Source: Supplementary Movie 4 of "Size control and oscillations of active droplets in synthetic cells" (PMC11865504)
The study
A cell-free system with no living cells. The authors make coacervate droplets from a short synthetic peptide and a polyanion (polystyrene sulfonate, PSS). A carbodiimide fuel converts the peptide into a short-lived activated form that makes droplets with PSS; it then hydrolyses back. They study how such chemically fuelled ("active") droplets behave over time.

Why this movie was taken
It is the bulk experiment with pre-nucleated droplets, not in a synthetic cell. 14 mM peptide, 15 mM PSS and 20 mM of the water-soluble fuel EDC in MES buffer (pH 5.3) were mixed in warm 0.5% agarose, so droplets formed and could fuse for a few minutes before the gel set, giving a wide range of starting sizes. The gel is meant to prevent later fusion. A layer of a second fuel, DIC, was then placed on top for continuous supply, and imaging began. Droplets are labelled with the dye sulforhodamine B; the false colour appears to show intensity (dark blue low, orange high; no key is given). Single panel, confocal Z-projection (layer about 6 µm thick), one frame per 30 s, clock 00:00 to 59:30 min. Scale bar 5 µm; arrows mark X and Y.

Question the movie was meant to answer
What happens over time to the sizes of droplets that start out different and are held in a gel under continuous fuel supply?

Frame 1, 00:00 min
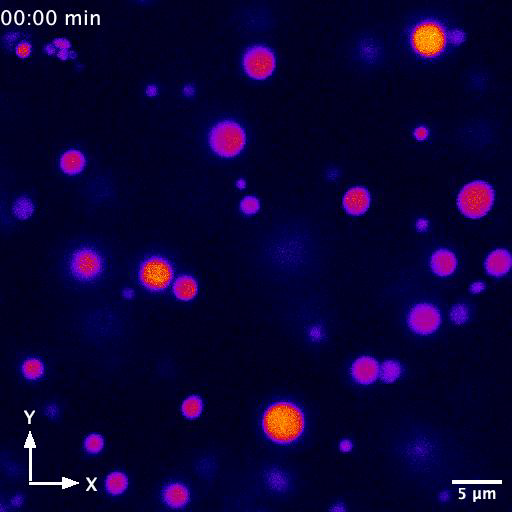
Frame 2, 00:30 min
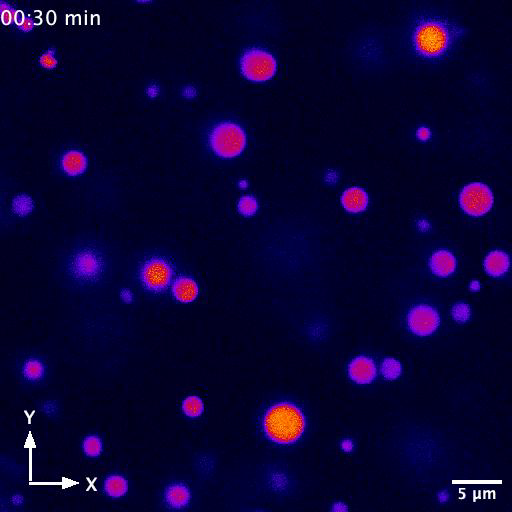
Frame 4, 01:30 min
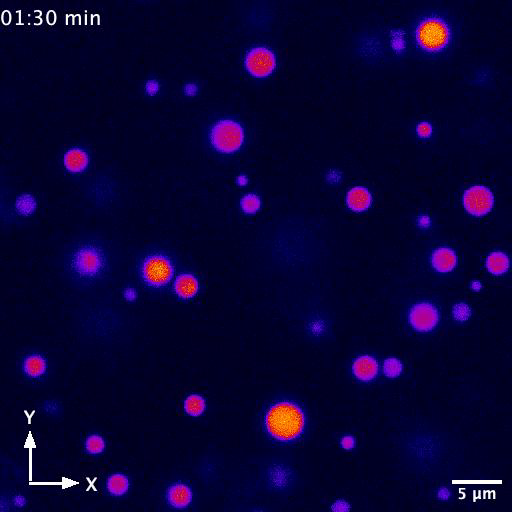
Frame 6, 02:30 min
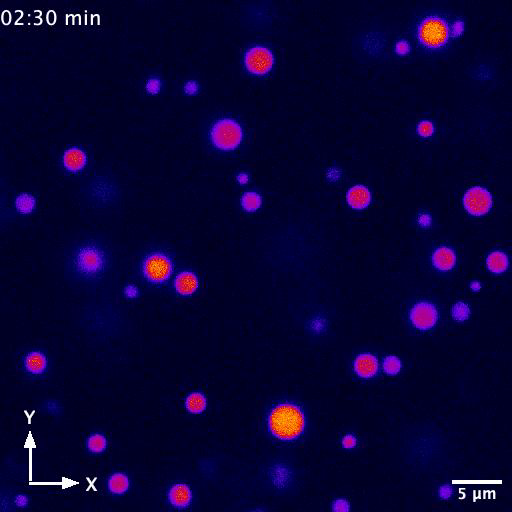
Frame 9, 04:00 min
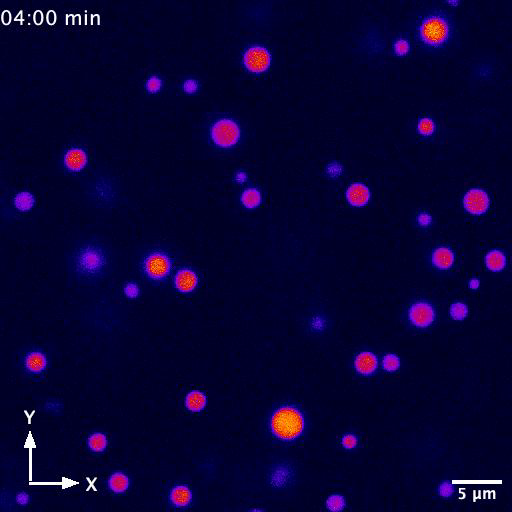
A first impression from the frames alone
The smallest droplets are often close companions of larger ones, and these pairs do not equalise. Frames: several of the smallest well-seen droplets (about 1.0-1.4 µm) lie within 1-3 µm of a partner of about 1.6-1.9 µm, whereas more isolated droplets are mostly about 1.6-2.3 µm. The small member of the lower-right pair shrinks from roughly 2.1 to 1.4 µm by 10:00, passing below the field's typical size while becoming no dimmer. Established: diffusion between close neighbours should be fastest, so size-equalising exchange should act most strongly there. Inference: neighbours may compete for freshly activated peptide, so crowding could set the plateau size. This may explain why convergence is incomplete. The sample is small, and depth separation is unknown.

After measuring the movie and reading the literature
Crowded droplets may settle slightly smaller, unproven
Close neighbours among these fuelled droplets are no more unequal than chance and some apparent pairs are depth effects, but the three smallest tracked droplets all have near neighbours, and a fragile link between crowding and smaller final size remains untested in three dimensions.

These droplets are held at a common size by fuel. The first reader noticed small droplets beside larger ones that never equalise, and proposed competition between neighbours. The test that would decide this, true three-dimensional distance and volume over several fields, cannot be run on a projection. The direct pair test came out against it: 11 close pairs differ by 0.097 um in radius, against 0.108 um when sizes are shuffled.

Of the four named pairs, two are measurably unequal. The lower-right companion shrank to 0.55 um beside a partner of 0.71 um before it began to fade; the pair left of centre-right ends at 0.77 and 0.54 um, both sharp. The touching pair may be one droplet lying over another in projection, and the late upper-right companion is still entering the layer, so its size is unreadable. The focus slips near frame 50 and then drifts, and fading droplets lose apparent radius. I first took depth to explain most of the small companions; the re-check does not support that, because at least two of the three smallest droplets were not clipped when measured.

Those three smallest of 29 all have a neighbour within about 3 um, while only 7 of 29 do. That is suggestive but chosen after the fact, and among the eight smallest droplets that stayed in the layer only one has so close a neighbour. Nearest-neighbour distance does not predict radius at any of six times under strict selection. Local density does, once starting size and brightness are held fixed (rho -0.55, n = 29; -0.60 in 20 well-placed droplets), but not without one seven-droplet cluster (-0.13, n = 22). Starting size itself predicts final size (rho 0.60), a spread visible in Supplementary Fig. 10A.

In Movie 3, the one other movie opened, droplets farther from neighbours are larger from 10 to 40 min. The trend is lost at 50-60 min when brightness is held fixed, and its absence at 3-7 min is not clear-cut. Synthetic images show no consistent fitting bias, but one of five null draws reached p = 0.02.

Seen: two unequal pairs, and a fragile statistical link in two fields. Untested: cause. Competition is plausible from the paper's diffusion and reaction constants (inference), yet would shrink both partners. The nearest paper opened, PMC8217494, found no effect of neighbour distance on growth in another active coacervate. The source paper reports no local-spacing analysis in the passages I read.

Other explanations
1. Local competition for activated peptide lowers plateau size: about 30-35%.
For: density effect in Movie 4 (n = 29), also in the 20 in-layer, off-edge droplets; NN trend in Movie 3 at 10-40 min; the 3 smallest droplets all have close neighbours. Plausible by inference: with D = 300 um2/s and deactivation 0.012/s the reaction-diffusion length exceeds 100 um, and my own rough estimate of screening between droplets is about 8 um.
Against: Movie 4 NN null at 6 of 6 times (strict); effect lost without one cluster (n = 22); Movie 3 fades when brightness is held fixed at 50-60 min; 2D distances; simple competition should shrink both partners, so it does not by itself explain unequal pairs; PMC8217494 reports no neighbour-distance effect on growth rate in another system.

2. Depth and brightness confound. Can contribute (about 30% as main cause of the crowding trend). Brightness correlates with radius in Movie 3 (rho 0.46-0.69) and once with NN (0.52, p 0.007). Holding brightness fixed leaves the trend at 10-40 min but removes it at 50-60 min.

3. Chance and multiple testing, with a local regional difference (right-hand cluster): about 30%. Many tests, two fields. One of five synthetic draws with no real effect gave p = 0.02.

4. Fitting bias between neighbours: about 5%; synthetic recovery was good, though it was not run on touching pairs specifically.

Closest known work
Nearest opened: PMC8217494 (Nakashima 2021). Same: individually tracked active coacervate droplets, neighbour distance tested. Differs: enzyme-driven ATP system, fuel added in doses, initial growth rate rather than fuelled steady size; it reports no effect of neighbour distance.
PMC11865504 (source, opened): same droplets, size convergence and global density, no neighbour analysis in the passages read.
PMC8241490 (not opened, search opening only): theory of chemical control of condensates.
PMC9400878 (not opened): single-droplet analysis of fuel-driven coacervates in microfluidics.
What would be new, if true: dependence of fuelled steady size on local spacing. My searches cover only open titles and abstracts, so absence is weak evidence.

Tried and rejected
Rejected on re-check: my claim that most small companions are depth illusions; clipping disqualifies parts of the record but does not account for tracks 24 and 28, nor fully for 22.
Pair-difference permutation: null (11 pairs). NN against radius in Movie 4: null under strict selection at 6 of 6 times. Density partial correlations: significant in the full set, lost without the right-hand cluster. Movie 3: trend at 10-40 min, lost given brightness at 50-60 min. Local density (5 um) instead of NN in Movie 3: not significant at 10 and 20 min, -0.30 to -0.53 later under the strict cut, p 0.002-0.08. Synthetic fits: sizes recovered. One run gave no output and was repeated shorter.
Cannot be run: true 3D distance and volume (only projections exist here); varied droplet density; passive control movie; replicate fields.

